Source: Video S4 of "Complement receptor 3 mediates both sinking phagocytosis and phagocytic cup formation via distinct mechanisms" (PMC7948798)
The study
The authors isolate resident peritoneal macrophages from wild-type and knockout mice, present them with human red blood cells coated with antibody, or with antibody plus complement, and use live 3D spinning disk confocal imaging to ask how each receptor system handles the particles.

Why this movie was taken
It shows a wild-type macrophage with red blood cells coated only with mouse IgG (anti-human CD235a), as a reference for macrophages lacking the kinase Syk. Green is Alexa Fluor 488 anti-F4/80 antibody, a macrophage marker and membrane label. Red is CellMask Orange, a plasma membrane stain applied to the red blood cells; yellow or orange is where the two colours overlap in projection. Single panel; each image is an extended focus projection of a two-colour z-stack. 16 time points, 15 s apart, about 4 min in all. Field about 47.3 µm wide by 48.5 µm high (black side borders excluded). No clock or scale bar is printed.

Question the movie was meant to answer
How do the macrophage and an IgG-coated red blood cell behave after contact, and do the shape and position of either change over time?

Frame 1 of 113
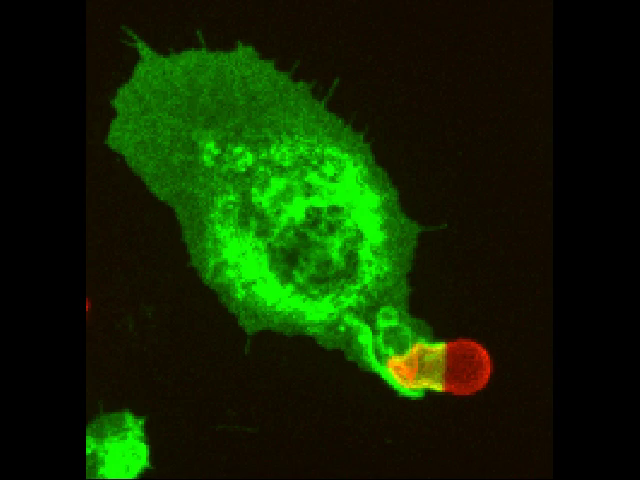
A resident peritoneal macrophage is already partway through engulfing an IgG-coated human red blood cell. From other work, Fcγ receptors on the macrophage bind the Fc ends of the antibody, Src-family kinases phosphorylate their ITAM motifs, and Syk docks there and relays the signal to PI3K, Rho-family GTPases and actin. New receptor–IgG bonds and actin polymerization then carry the membrane around the target as a phagocytic cup. This cell has Syk, so it sets the reference for what Syk-deficient macrophages may fail to do.

The macrophage has spread thinly on the side away from its target, with fine filopodia or retraction fibres at its edges. At the opposite end its F4/80-labelled membrane sleeves the inner half of the red cell and stops at a sharp rim, while the outer half is still uncovered. The red cell is no longer a disc: it is about 11 µm long, with a rounded free cap roughly 5–6 µm wide, a narrower sleeved waist and an angular inner end. That shape suggests the cup is squeezing its deformable prey, probably through actin and perhaps myosin, neither of which is labelled. The F4/80-lined rings beside the cup may be vacuoles or folded ruffles. The open question is whether the rim advances and closes.

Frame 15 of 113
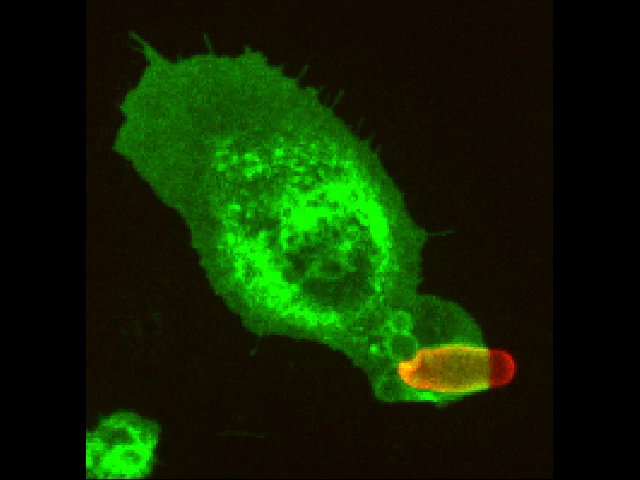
The phagocytic cup is advancing quickly: over about 30 s the macrophage extends its F4/80-labelled sleeve from just over half to more than three-quarters of the red cell's length. The rim gains about 3.5 µm along the prey, in similar steps across the two 15 s intervals, leaving only a 2–3 µm cap bare. The prey is not pulled in. Its inner end moves about 1 µm outward, together with the nucleus and the surrounding cell body, which shift about 1 µm toward the target while the spread lamella behind them stays put. The macrophage is therefore growing out along its prey and bringing its body up behind the cup. This fits Syk-dependent actin polymerization zippering membrane over fresh IgG.

A thin lobe swells outward along one flank while the thick fold on the other spreads out, perhaps supplying membrane to the cup. The red cell lengthens from about 11 to 12 µm, its cap narrows to about 4 µm, and the sleeved part is now the wider region. Constriction has therefore moved forward with the rim, probably as an actomyosin squeeze. The neighbouring rings stay round and closed, favouring vacuoles over ruffles.

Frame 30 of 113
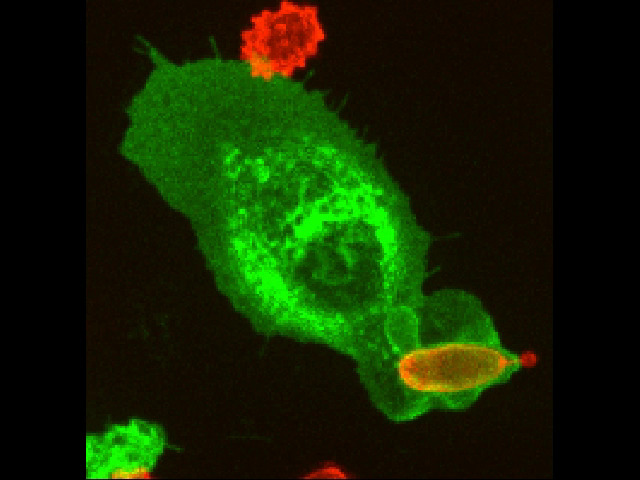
The phagocytic cup is closing like a purse string, and it is pinching its prey. Over about 30 s the macrophage draws the rim down over the bare cap, which shrinks to a bead about 1.5 µm across, joined to the engulfed body by a thin neck inside a tapering F4/80-labelled collar. Contraction of actin and myosin at the rim probably drives this, since zippering alone would not obviously throttle the cell to a thread; in other macrophages, myosin-II contributes specifically to cup closure on IgG targets (PMC8585483). The neck still holds CellMask, so sealing and scission are not established.

The engulfed body, about 11 µm long, loses its angular inner end and becomes a smooth ellipsoid. The two rings beside it give way to one larger oval ring, as expected if vacuoles fused, while the ring on the other flank disappears and the lobe there swells. That vacuole may have added membrane to the surface, but it could simply have moved.

A spiky red cell, an echinocyte, now overlaps the macrophage's far edge in projection, with no cup visible. A companion 3D view of this same encounter shows it still just clear of the membrane, so contact has probably not begun.

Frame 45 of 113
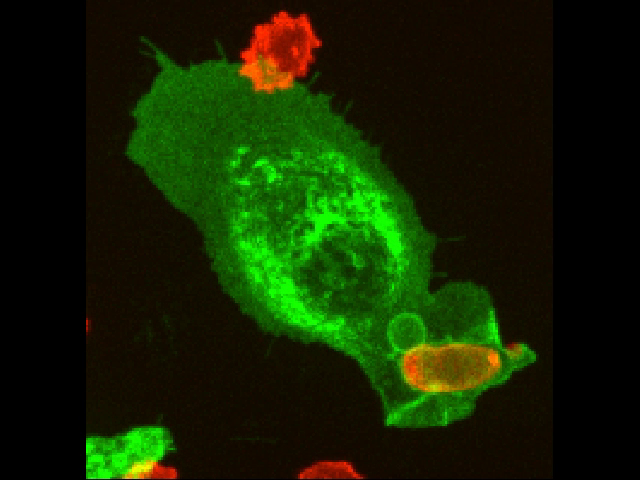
The macrophage appears to have severed its prey: the red cell's main body is now enclosed, and a fragment is left outside. Within 15 s the CellMask thread in the neck vanishes while the collar tip grows about 1.5 µm outward, and the bead sits beside the tip, no longer in line with the body. The main body recoils from about 11 to 10 µm, its pointed outer end turns blunt, and a bright CellMask spot there is probably the collapsed neck. This supports contractile pinching, though a thread or opening too fine to resolve could remain, so phagosome sealing is likely but unproven. In the next 15 s the tip stops advancing; instead the bead moves about 1 µm back toward the body as F4/80 membrane rises around it, so the collar is probably capturing the fragment through its own IgG.

The nucleus and surrounding cell body have now shifted roughly 2 µm toward the prey since the first frame. The adjacent vacuole rounds up, still fully ringed by F4/80 and separate from the phagosome, while the flank lobe flattens into an angular, folded lamella.

At the far edge, the echinocyte's overlap with F4/80 membrane about doubles in the last 15 s. The companion 3D view shows it coming to rest against the rim without membrane rising around it, so this is settling rather than a second cup.

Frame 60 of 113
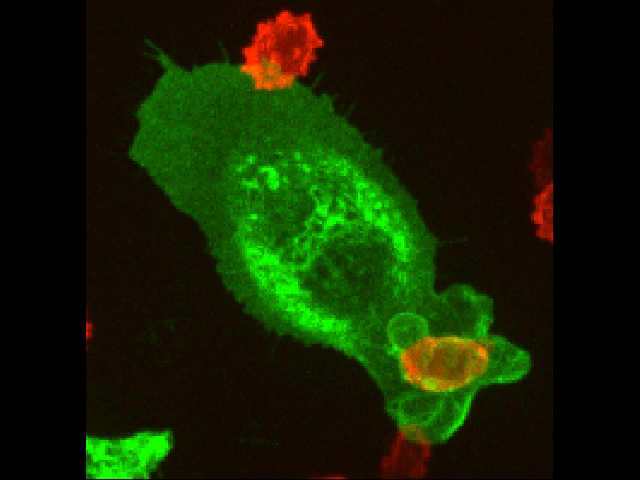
The new phagosome appears to fuse with its neighbouring vacuole, and the prey relaxes into the added space. Within the first 15 s the F4/80-labelled wall between the two compartments disappears while the vacuole's free rim stays bright, leaving one keyhole-shaped outline, and a shoulder of the red cell bulges into the gap. Projection could hide a tilted wall, but the sudden loss of only the shared wall makes fusion likely. Macropinosomes are known to fuse with new phagosomes in Dictyostelium (PMC13143211); what this vacuole is remains a guess.

The cup has also stopped squeezing. Over 30 s the enclosed red cell shortens from about 10 to 9 µm and widens from about 5 to 5.5 µm, as expected if constricting tension falls. It stays close to where it was captured, its centre shifting only about 0.6 µm, mostly toward the vacuole.

The closed collar turns into a broad, rounded ruffle, probably driven by residual actin assembly. The severed bead dims and shifts about 2 µm back toward the phagosome; the companion 3D view shows the ruffle covering it completely, so the macrophage has taken in both parts of its prey, sealed or not. The flank lobes fold into curved ruffles. In the last 15 s a faint, elongated red cell appears against the lower one, a possible new contact. The far echinocyte gains no further overlap.

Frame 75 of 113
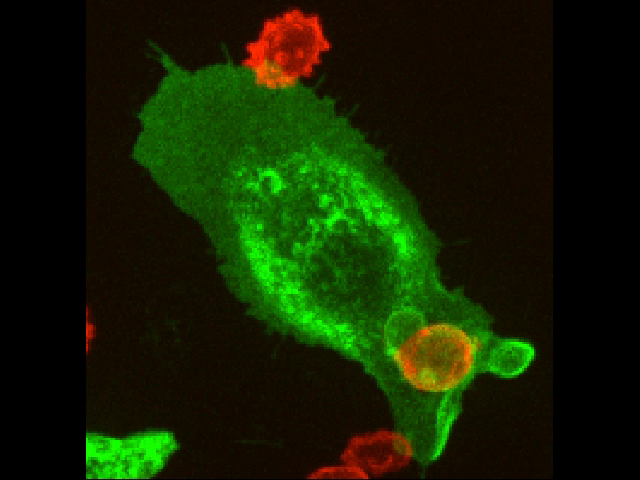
The macrophage is letting its enclosed prey spring back to a rounder form: over 30 s the red cell's outline goes from about 9 × 5.5 to 8 × 6.5–7 µm as its outer end retracts and it widens. This supports release of constriction, with phagosome tension and the red cell's elastic spectrin skeleton probably both contributing. The projection cannot tell a sphere from a disc seen face-on. Its inner end shifts about 0.7 µm toward the nucleus, but the change of shape leaves inward transport unclear.

The former vacuole stays open to the phagosome: one unbroken F4/80 outline runs around both, no wall reforms between them, and the red cell lies with a flat face toward the clear pocket. Faint CellMask now builds up in the pocket and its membrane, as expected if dye from the prey spreads through a shared compartment.

The macrophage is also remodelling the capture site. One flank lobe collapses into flat lamella, while the other stretches into a smooth, tapered sheet. The collar narrows at its base into a bulb containing an F4/80 ring but little CellMask, perhaps a curling ruffle closing around fluid. A faint CellMask remnant remains between bulb and phagosome.

The red cell below swings away with only slight overlap, and the echinocyte's overlap shrinks, so neither contact has produced a cup.

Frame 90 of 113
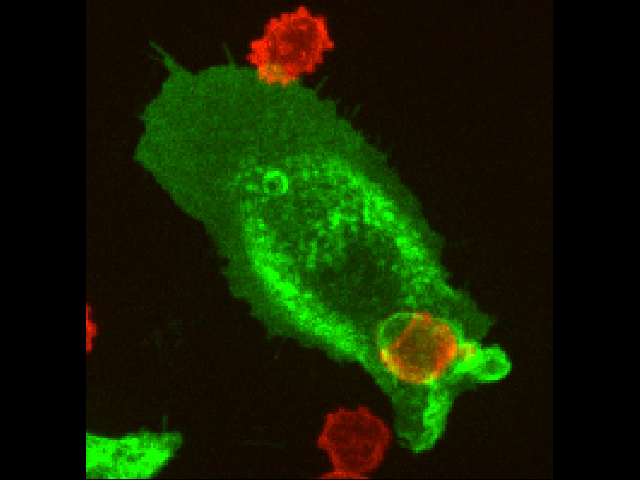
The macrophage now draws its enclosed prey inward. The phagosome moves only about 0.4 µm toward the nucleus in the first 15 s but over 1 µm in the next, while the neighbouring cell margin stays put, so whole-cell drift does not explain it. The bulb shortens by about 2.5 µm and the lower sheet withdraws into folds, so retraction of the capture site's actomyosin cortex probably carries the prey in. Dynein pulling along microtubules could contribute.

The merged phagosome is also rounding up. The notch between the old vacuole and the prey's compartment smooths out, so a single F4/80 contour encloses the red cell and the clear pocket. In the last 15 s the red cell's face toward the pocket turns from flat to slightly hollow and its outline becomes indented. That face shows CellMask with little F4/80, as expected of a bare red-cell surface lying in fluid rather than against a separate vacuole wall.

A CellMask-bright remnant sits in the condensed F4/80-rich neck beside the phagosome, which fits the severed fragment being drawn in separately. The red cell below has lost contact and the echinocyte remains uncupped, so touching alone has not triggered engulfment.

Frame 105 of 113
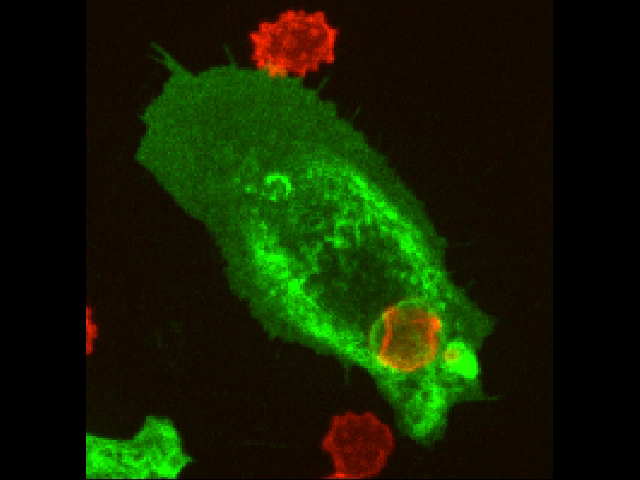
The macrophage keeps hauling the phagosome toward its nucleus, about 2 µm over 30 s, while the nearby cell margin holds still. The cell clears the capture site at the same time: the F4/80-rich bulb retracts about 3 µm, loses its lumen and condenses into a compact knob, and the lower sheet folds back, with a fine fibre at the edge beside it. Cortical contraction probably drives the retraction, with dynein still possible for the phagosome.

The vacuole no longer bulges separately, which completes the rounding of the merged compartment. One nearly circular F4/80 contour, about 7.5 µm across, now encloses the red cell, with clear space about 1–1.5 µm deep on both of its indented faces. The prey may be resuming a biconcave form in this fluid-containing phagosome, or partly collapsing. The phagosome's own contour carries weak CellMask, so some dye has probably passed from the prey to the host membrane.

The severed fragment appears as a separate CellMask-bearing ring, about 1.5–2 µm wide, beside the knob and apart from the phagosome, consistent with its own small compartment. The echinocyte's overlap shrinks further, and the lower red cell brushes the sheet without a cup forming.

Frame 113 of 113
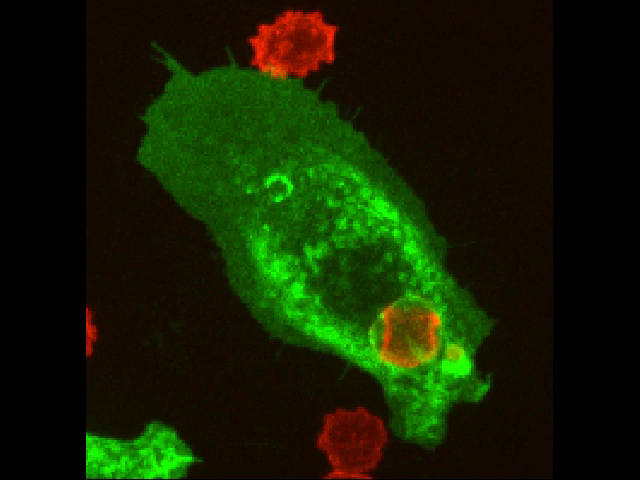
The macrophage's inward transport slows: the phagosome moves only about 0.4 µm closer to the nucleus in this last interval, against roughly 1 µm per 15 s before. Cortical pull from the capture site may be nearly spent, since the F4/80-rich knob shrinks and retracts only slightly; crowding against the nucleus could also brake it. The red cell keeps its two indented faces inside the round F4/80 contour, so the fluid-containing phagosome looks stable, with no visible breakdown of the prey. The severed fragment's small ring still sits apart, beside the knob.

The macrophage is also re-extending membrane: the lower sheet spreads into a flatter, thinner lobe, and a small curled ruffle forms where the fine fibre was, probably through renewed actin assembly.

Within about 4 min, this Syk-containing cell elongated, pinched and enclosed its prey, which then rounded, indented and moved inward. The echinocyte stays in contact, uncupped.

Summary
The Syk-containing macrophage engulfs IgG-coated prey by extending a membrane sleeve, constricting it and drawing the prey inward. From other work, Fcγ receptor–Syk signalling drives the actin assembly; neither is labelled here. At 0 s the F4/80-labelled cup already covers about half of an elongated red cell, and by about 30 s more than three-quarters, while the nucleus and cell body shift toward the cup. By about 60 s the rim throttles the remaining cap into a bead on a thin neck, probably by actomyosin contraction, and by about 75 s the visible thread is gone and the main body has recoiled. Between about 90 and 105 s the wall between the phagosome and a neighbouring vacuole disappears, so the two probably fuse, and the prey bulges into the added space and rounds until about 150 s. From about 165 s the phagosome moves clearly toward the nucleus, slowing by 225 s, while the capture-site protrusions retract, condense and partly re-extend. The indented red cell ends in a rounder, fluid-containing compartment and the severed fragment in a separate small ring.

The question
Both cells change shape and position, and the movie shows this clearly for one encounter. The macrophage grows outward over its prey (frames 1–30), ruffles around the closed site (60–75), then retracts (90–105). The red cell stretches to about 12 µm (15), is pinched (30–45), relaxes and rounds (60–75), and becomes indented (90–113). It stays near the capture site until about frame 75, then moves almost 4 µm inward, faster than the nearby cell margin (90–113).

The answer is partial for mechanism and for the start: first contact precedes frame 1, projection cannot prove sealing, and one wild-type cell cannot show what requires Syk. In the paper's Syk-knockout movie (Video S7), IgG-coated red cells stay attached without being ingested, which fits a need for Syk.

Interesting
1. The macrophage pinches off a piece of its prey and then takes in both parts. A 3D view of the same encounter (Video S5) shows the bead perched on the collar at about 75–90 s and fully covered by about 105 s. Cup closure may resemble trogocytosis: macrophages attempting to bite off part of soft IgG-coated gels form myosin-II rings at the constriction (PMC8585483), and Dictyostelium can sever budded yeast at the neck (PMC3022777). I am fairly confident of the severing and capture, less so of separate sealing. Myosin II inhibition, an actin reporter and a membrane-impermeant quencher of a red-cell label would test this.

2. An F4/80-lined vacuole beside the cup seems to merge with the phagosome between frames 45 and 53, soon after closure and about a minute before rapid inward transport. The shared wall vanishes in one 15 s step, the outline then stays continuous, and faint CellMask builds up in the former vacuole. It could be a macropinosome adding fluid and membrane, giving the prey room to change shape. Confidence is fairly high for the merger, because projection could still hide a tilted wall, and low for the vacuole's origin. Preloading vacuoles with fluorescent dextran and watching for transfer would test it.

3. The spiky red cell overlaps the macrophage from about 60 s, and Video S5 shows it resting on the rim from about 75 s, yet no cup forms by 225 s. It may carry less IgG, have a poor contact geometry, or meet a less responsive region. Confidence is high for the absent cup and low for the cause. Measuring IgG per cell and placing matched targets at different sites would test it.

